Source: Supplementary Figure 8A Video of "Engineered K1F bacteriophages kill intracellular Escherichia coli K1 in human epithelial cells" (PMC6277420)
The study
The authors made a GFP-labelled version of phage K1F, which infects E. coli carrying the K1 capsule, and study phage and bacteria together with cultured T24 human urinary bladder epithelial cells. The bacteria are E. coli EV36, a K-12/K1 hybrid displaying the K1 capsule, carrying a plasmid that expresses RFP.

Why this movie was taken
It is the no-phage condition of a pair of live time-lapse movies; the companion movie has phage K1F-GFP added. T24 cells in a glass-bottom dish, in Leibovitz medium at 37 °C, were incubated with EV36-RFP. Red is RFP in the bacteria. Blue marks the T24 nuclei (most likely NucBlue Live, the live nuclear stain in the methods). The grey background appears to be transmitted light. No phage was added, so no green phage signal is expected. Single merged panel, 25 frames, spinning disk confocal microscope. The frame interval, total duration and scale are not given in the text available, and no clock or scale bar is seen in the frames checked.

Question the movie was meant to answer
Without phage, what happens over time to the bacteria and to the human cells?

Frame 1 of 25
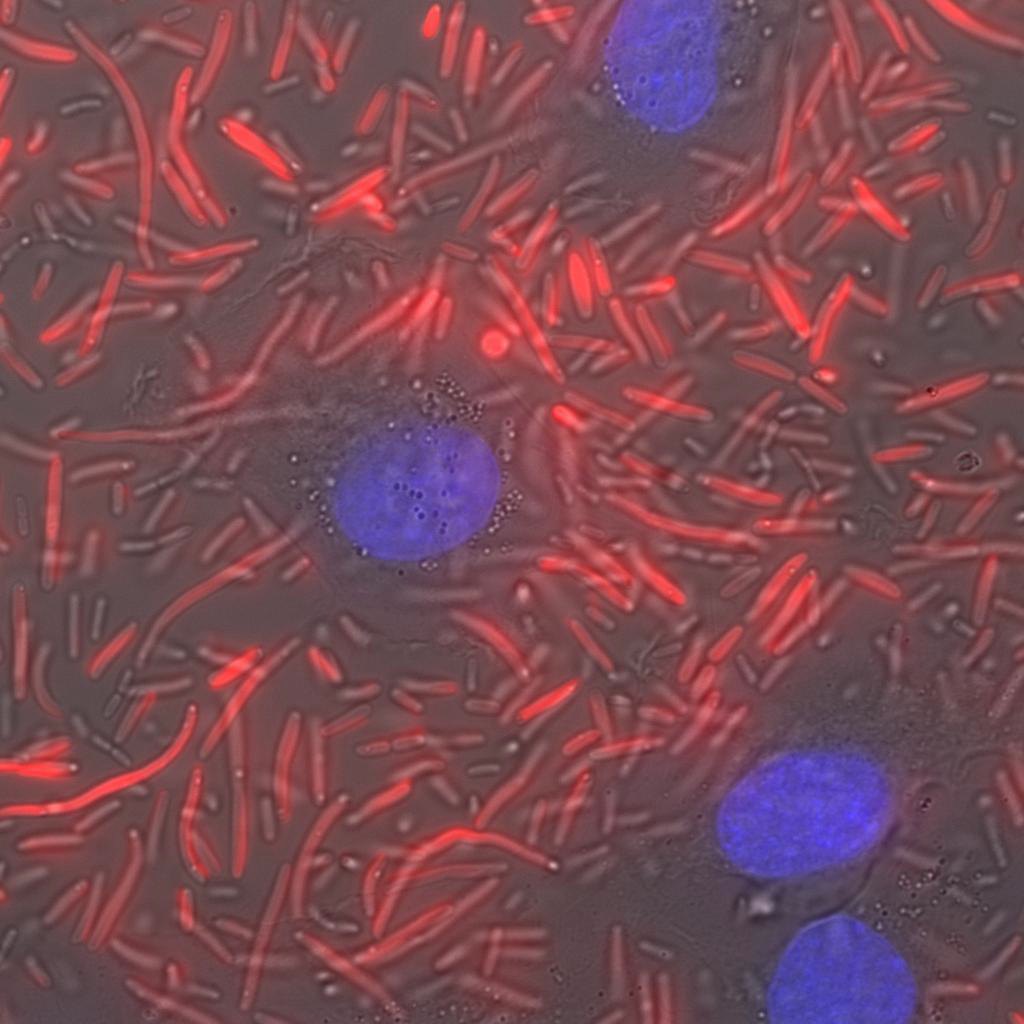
Human bladder epithelial cells (T24) share a dish with E. coli EV36, whose surface carries the K1 capsule, a polysialic acid coat. Because human cells also carry polysialic acid, the capsule helps K1 strains evade host immunity in other work; it is also the receptor that phage K1F binds and degrades. With no phage here, nothing in the design checks the bacteria except nutrients, oxygen and space, so the movie probes what unchecked growth does to both partners.

The bacteria already greatly outnumber the host cells, lying loosely scattered between them and against or over their thin margins, but roughly a quarter of the field is still open, so they have room to multiply. RFP varies widely between rods, from bright to nearly absent, probably through differences in plasmid copy number, plasmid loss or cell condition. Most are short rods, but several are long filaments that have grown without separating, and one bright body is round, perhaps a rod seen end-on or one with a weakened wall.

The four T24 nuclei in view are smooth and oval, with no condensation or fragmentation, and the central cell remains spread. Refractile granules around its nucleus are probably lipid droplets or endolysosomes, possibly a sign of stress. This single merged view cannot establish whether any bacteria are inside the cells.

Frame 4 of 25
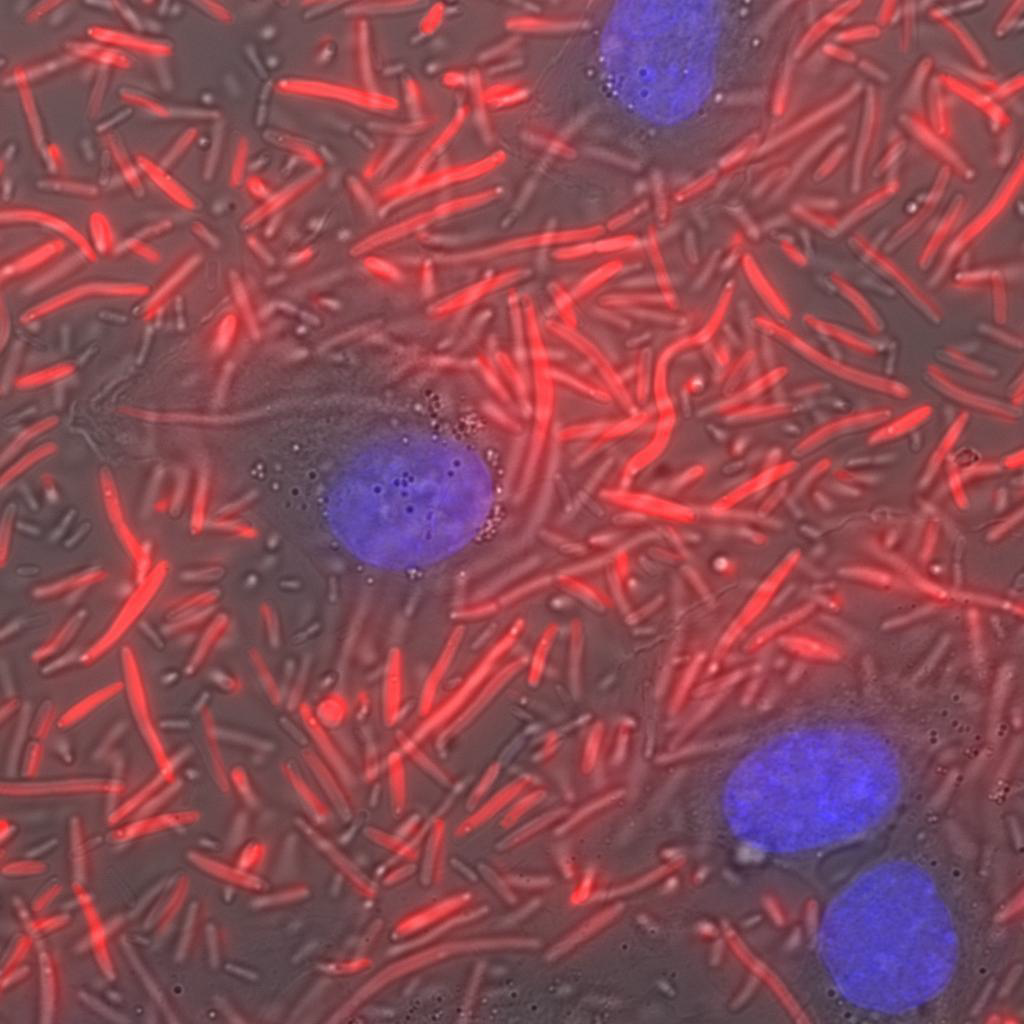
The bacterial population is mobile and already filling the space between the T24 cells: open ground falls from roughly 23% to 15% of the field. Almost no rod can be followed from one frame to the next, so most are not anchored; swimming, drift in the medium and pushing by neighbours could all contribute. More long, RFP-bright cells now lie beside the central cell, which fits continued growth with delayed division, although exchange with bacteria from elsewhere could look the same.

One long, faint filament is an exception: it stays along the central cell's extended side throughout, so it is probably adhering to that cell or trapped beneath it, or possibly inside it. Its outer tip holds its place for three frames, then slides toward the nucleus by about a third of a nucleus length, as if carried with the host. Lacy folds at the cell's outer margin change shape from frame to frame and are probably membrane ruffles. Round RFP-bright bodies wider than a rod reappear in different places, making my earlier end-on-rod explanation less likely than a rounded, wall-weakened bacterium.

The host nuclei remain smooth and uncondensed. The lowest nucleus moves closer to its neighbour, suggesting that its cell is still shifting or migrating, with no visible sign of death yet.

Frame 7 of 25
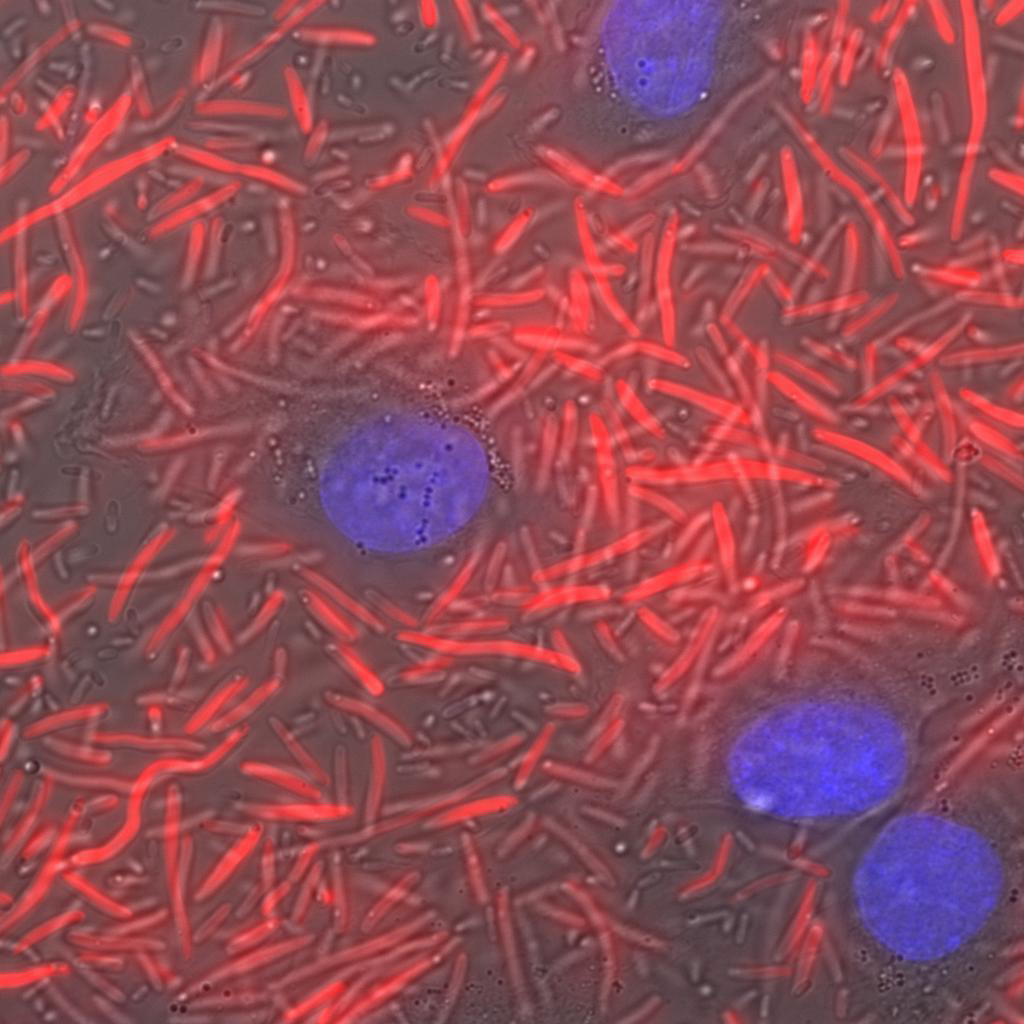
The T24 cells are still alive enough to move, despite the crowd of bacteria. The lowest nucleus shifts step by step past its neighbour, which itself moves a shorter way, and the central nucleus moves slightly. The top nucleus and a fixed dark body nearby hardly move, so this is cell or nuclear movement rather than stage drift. In the central cell, small droplet-like granules regroup over and beside the nucleus, probably carried by the cytoskeleton or by whole-cell shape change. All four nuclei remain smooth and uncondensed.

The bacteria keep changing places and still gain ground: open space shrinks from roughly 15% to 10% of the field, as continued growth would do, though rods settling into focus could add to it. The longest cells are often RFP-rich and the dimmest often short. Heavy RFP production may burden cells and delay division, or cells that stop dividing may simply accumulate RFP; focus also affects brightness.

The filament along the central cell appears to persist rather than leave. Its outer tip slides further toward the nucleus in each frame while its inner part stays against the granular cytoplasm, so it is probably being carried with the host cell, stuck to it, trapped under it or inside it.

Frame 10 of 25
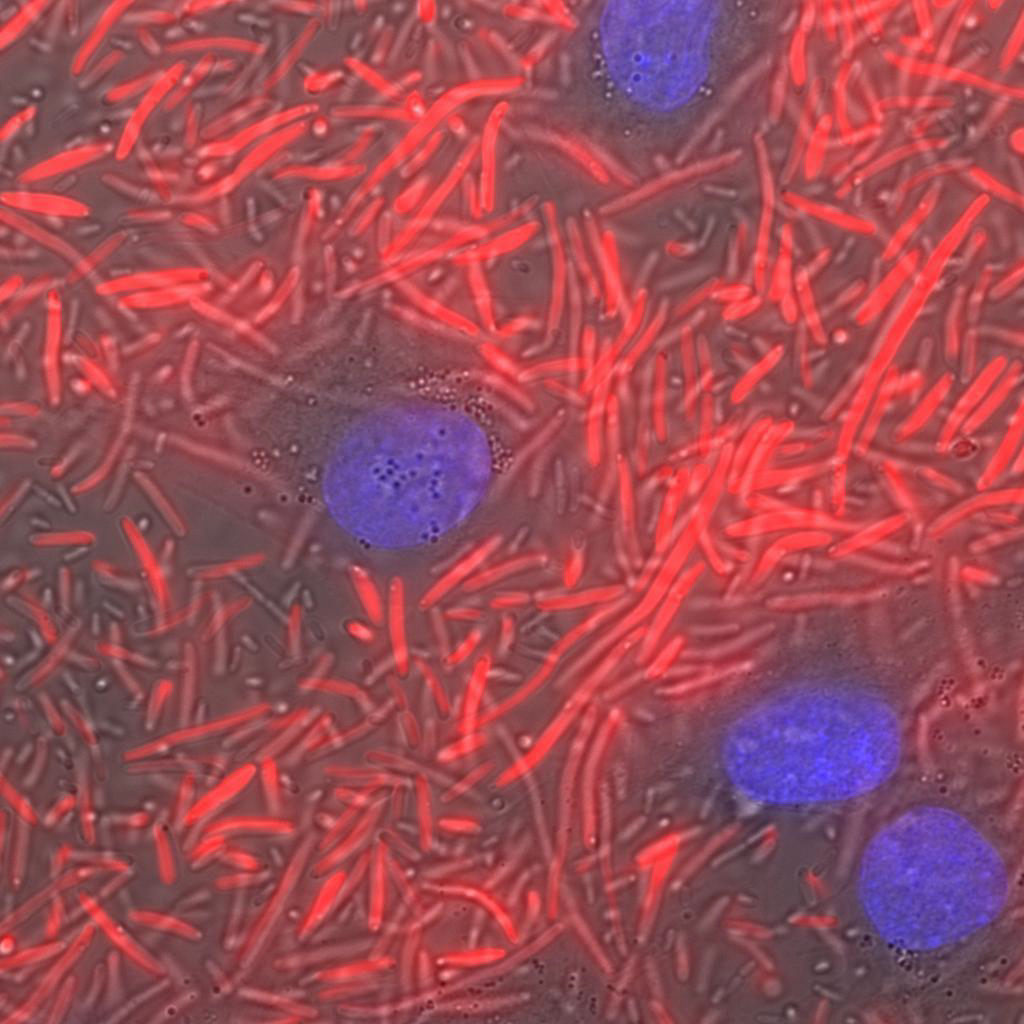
The longer bacteria are organising each other: between the central T24 cell and the lower pair, RFP-rich rods and filaments now lie side by side in bundles, where earlier they crossed at many angles. A diagonal bundle forms and keeps its general direction although its members change. Crowded rods tend to align simply because parallel packing lets them slide past one another, so crowding, perhaps helped by flow or the host cells' edges, is probably enough; the bundle need not mean mutual adhesion. The crowd is indeed still thickening, with open ground down from roughly 10% to 6% of the field, and shorter, dim rods dominate the looser area beside the central cell.

The host cells' thick perinuclear regions hold few sharply focused rods, probably because their bodies exclude them. The lower pair's nuclei shift slightly, and the upper one moves off a bright spot at its edge, which now looks like a cytoplasmic body rather than part of the nucleus. Droplet-like granules of the central cell still rearrange, and all four nuclei remain uncondensed.

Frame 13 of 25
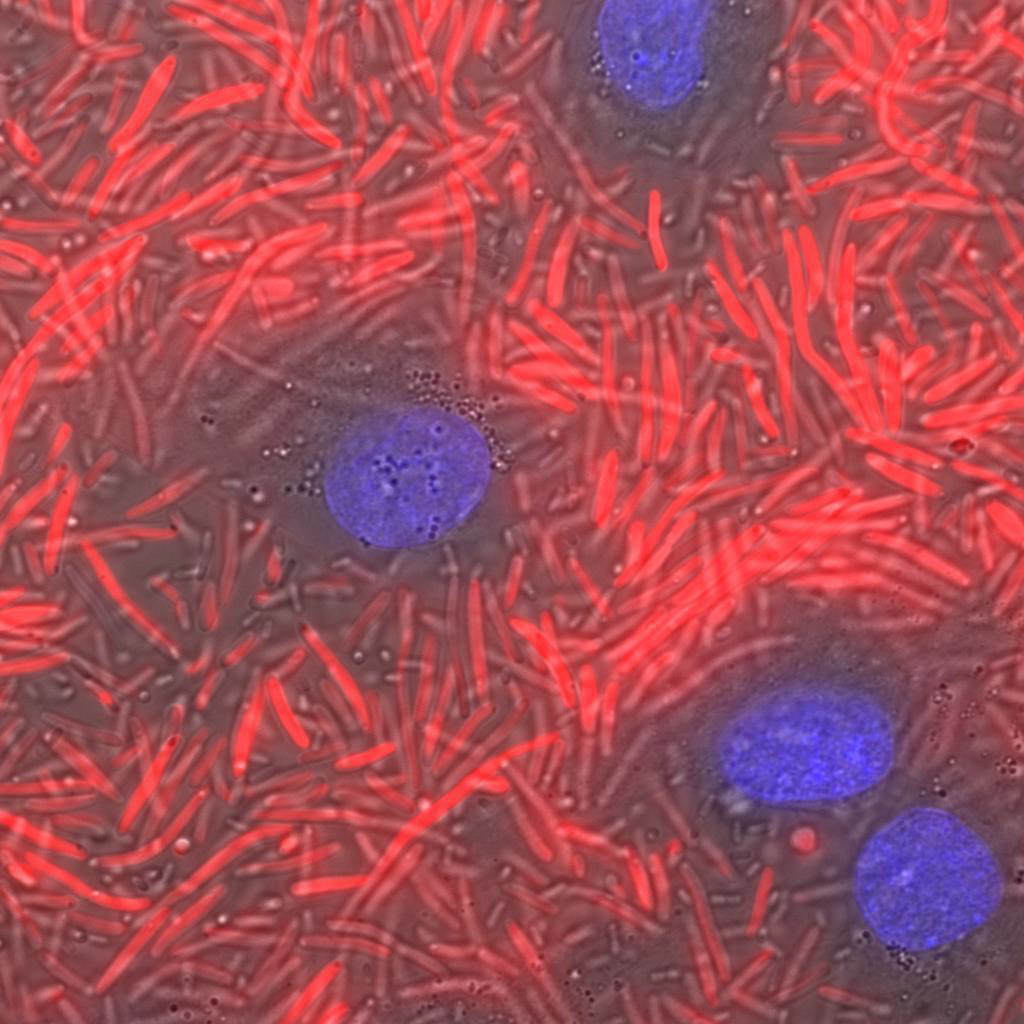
The bacteria are packing into larger aligned patches, and the T24 cells now seem to help set their pattern. The dense bundle between the central cell and the lower pair swings over successive frames from a steep diagonal into an arc skirting the upper cell of that pair. This strengthens the idea that raised host cell bodies act as obstacles that rods slide along, as rods do at walls in other dense suspensions. Flow could still contribute.

The spaces away from the nuclei also look fuller, including part of the formerly loose area beside the central cell. That fits continued growth, although mobile rods may simply be redistributing or entering the focal plane. Clearer margins surround the nuclei, consistent with thick cell bodies keeping rods out of focus or out of the way, rather than with bacterial killing.

The lower nuclei shift only slightly, and the central cell's granules stay clustered. All four nuclei remain intact, so crowding has caused no visible nuclear collapse.

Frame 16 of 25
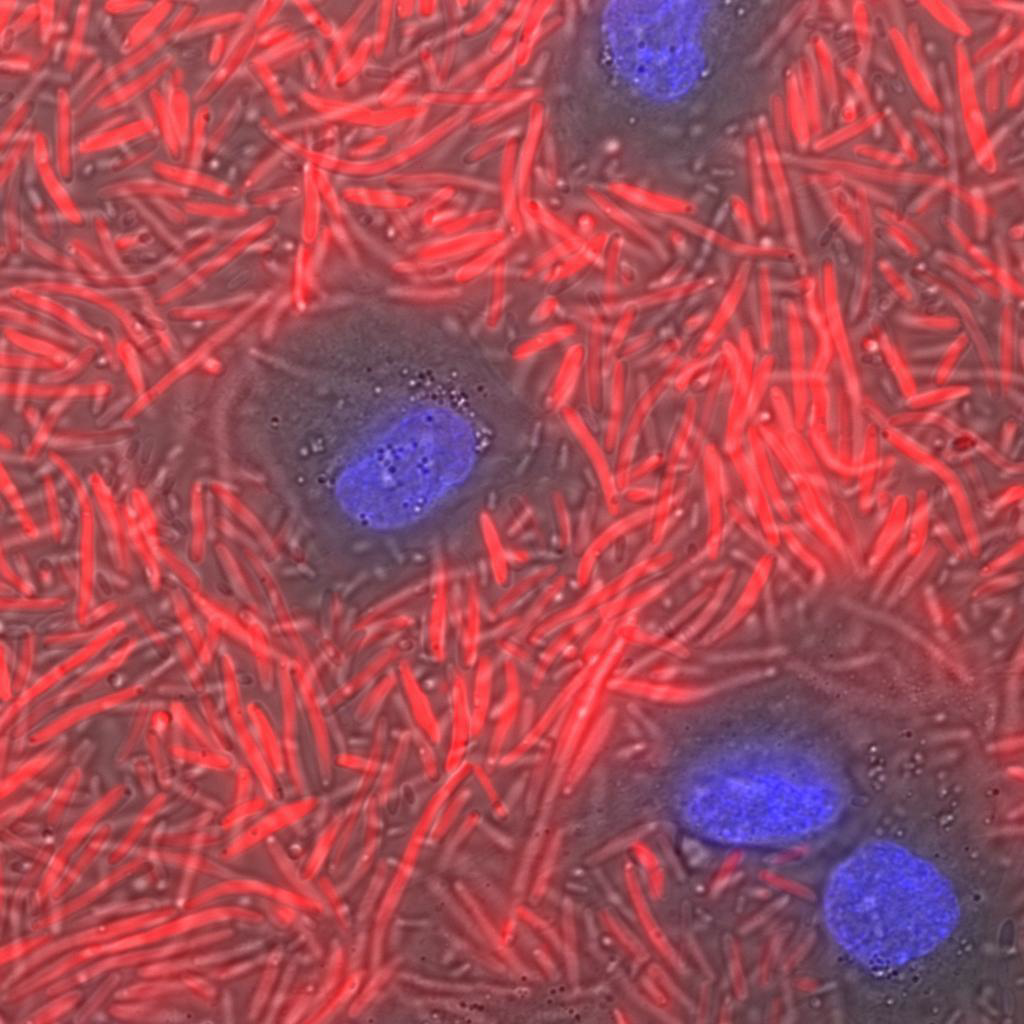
The T24 cells now show their first clear sign of damage: they appear to be pulling in, and their nuclei are shrinking. The central nucleus keeps its broad oval through the next frame, then narrows and becomes slightly lobed over the following two, losing about a quarter of its outline. The other three contract less, the top one deepening its indentation. The central cell's extended side also gives way to a compact, darker body, and bacteria pack the formerly loose area beside it.

A spread cell's cytoskeleton helps hold its nucleus flat, so detachment and loss of tension could shrink its outline; early dying, with water loss and chromatin compaction, could too. Nutrient depletion, acid or bacterial products are plausible causes, untested here. A rising cell body may alter the optical section, but stepwise shrinkage favours a real change. No nucleus has fragmented, so death is not established.

The lower pair shifts together, sliding roughly parallel to the dense bundle along its flank rather than into it. The arc over them breaks up into differently angled patches, consistent with moving host cells reshaping the bacterial packing.

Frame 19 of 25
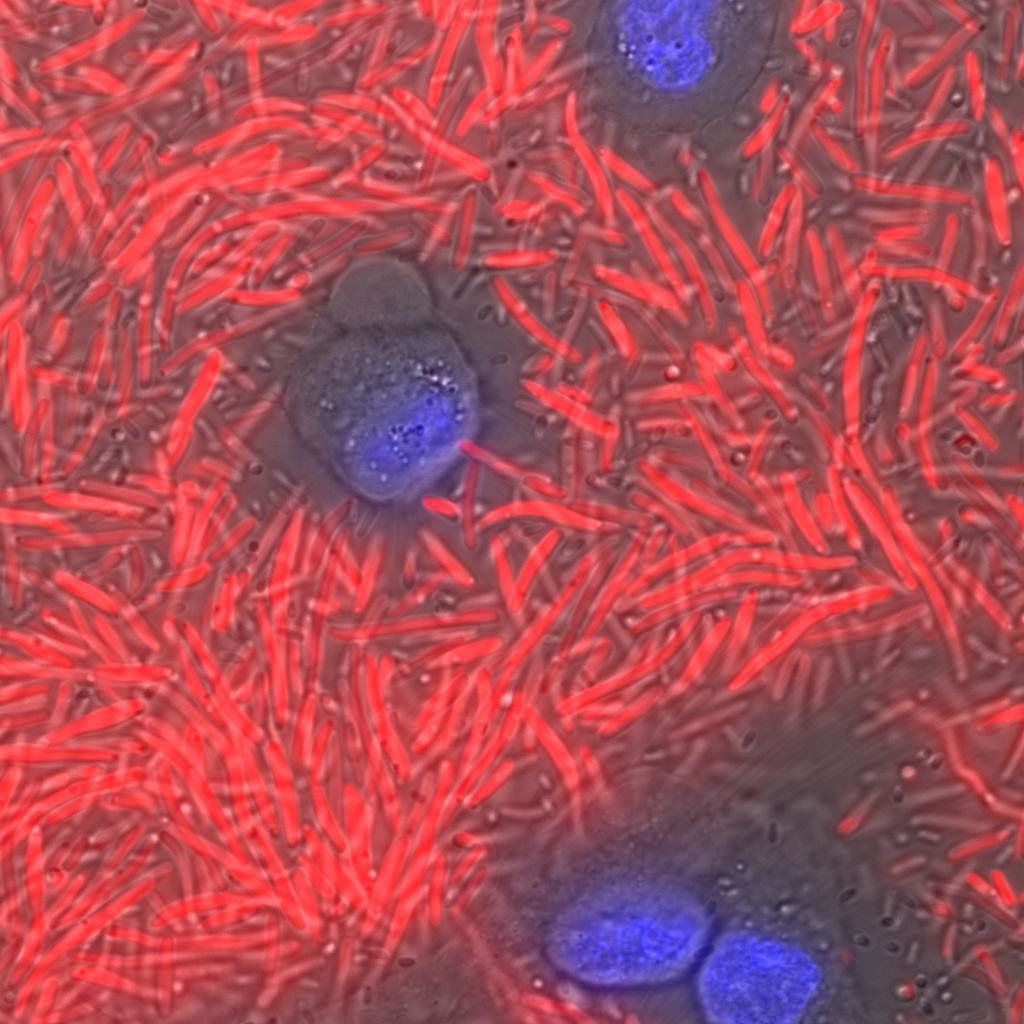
The central T24 cell is now severely injured and probably dying. It withdraws its spread margins over successive frames, rounds up, and in the latest frame bears one large, smooth bulge that its granules do not enter. This is most likely a bleb, where membrane has detached from the actin cortex and cytoplasmic pressure inflates it. A single balloon-like bleb suits swelling injury or membrane damage, but apoptotic cells, and living cells that contract as they detach, bleb too. Its nucleus narrows, then blurs and stains unevenly, partly because the rounded cell lifts it out of focus. NucBlue enters live cells, so it cannot show whether the membrane has leaked.

The top cell follows more slowly, with a clearer outline and a smaller, deeply indented nucleus. The lower pair instead speeds up, travelling together by more than one nucleus length, over twice as far as in the previous interval, while its nuclei largely hold their shape. The sparse strip behind it probably still holds thin, fibrous host cytoplasm. The pair may be migrating, or its rear may be letting go and the bodies recoiling; detaching interphase cells leave retraction fibres in other work (PMC10165398). Either way, injury is not synchronous.

Bacteria remain dense and realign around the moving hosts. Some bright rods touch the central cell, but contact does not show invasion or cause.

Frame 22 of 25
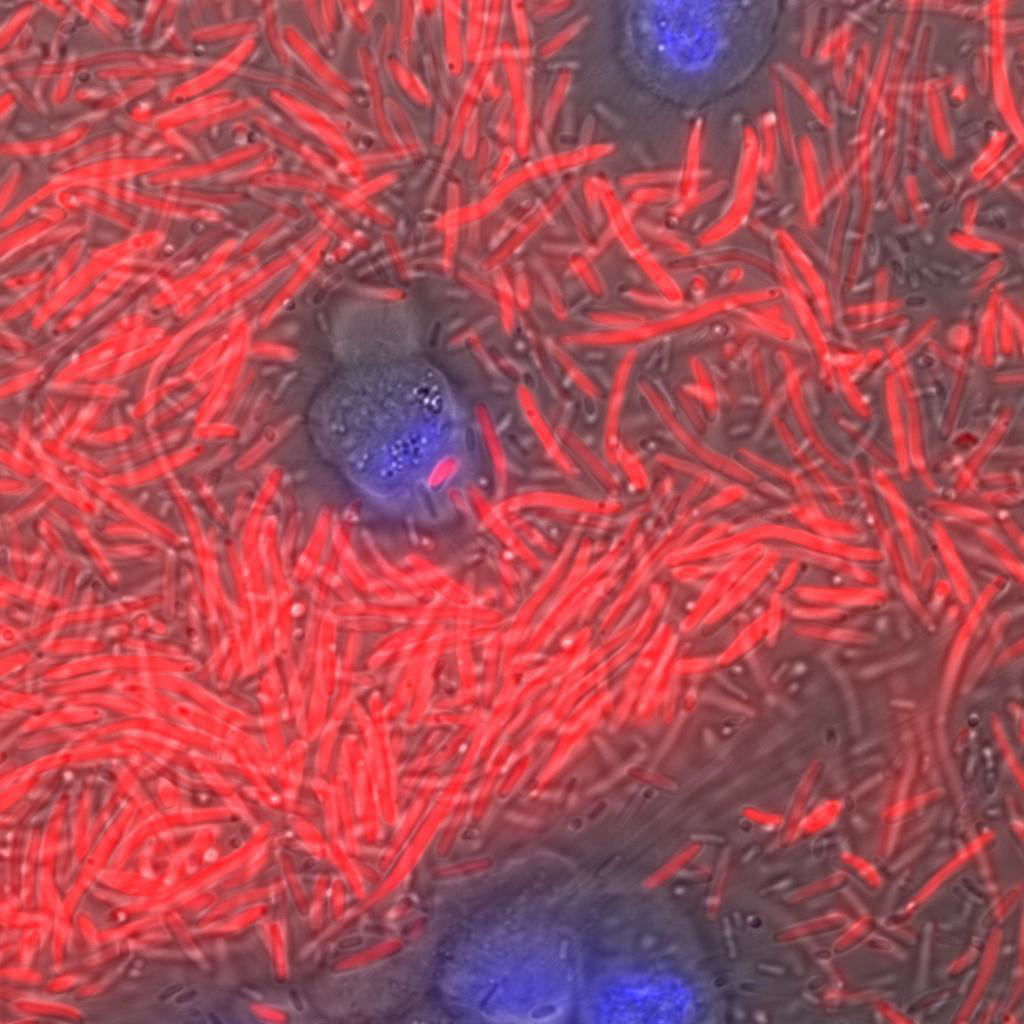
Injury is spreading through the T24 cells, still at different rates. The central cell's body keeps shrinking, while its nucleus no longer gets smaller but dims and blurs toward one edge, probably as rounding lifts it out of focus. Its bleb persists, loses its sharp rim and narrows slightly, so the cell may be starting to pull it back, or it may be losing pressure; a tilt out of focus would also soften the rim. Shrinkage weakens my swelling-injury suggestion, though a rounding cell also shifts the optical section, and the mode of death stays open.

The top cell is now rounder, with a smaller nucleus. The lower pair keeps moving away while a nearby dark body stays fixed, so this is real movement. One of its nuclei loses its crisp outline in the last two frames, perhaps as that cell starts to round up. Straight fibres behind the pair are probably stretched cytoplasm or retraction fibres.

Bacteria pack into tighter curved bundles between the hosts, and rods, many short and RFP-dim, occupy ground the pair vacated. A short RFP-bright rod stays near the central cell and finally overlaps it, suggesting adhesion or trapping; overlap cannot show entry.

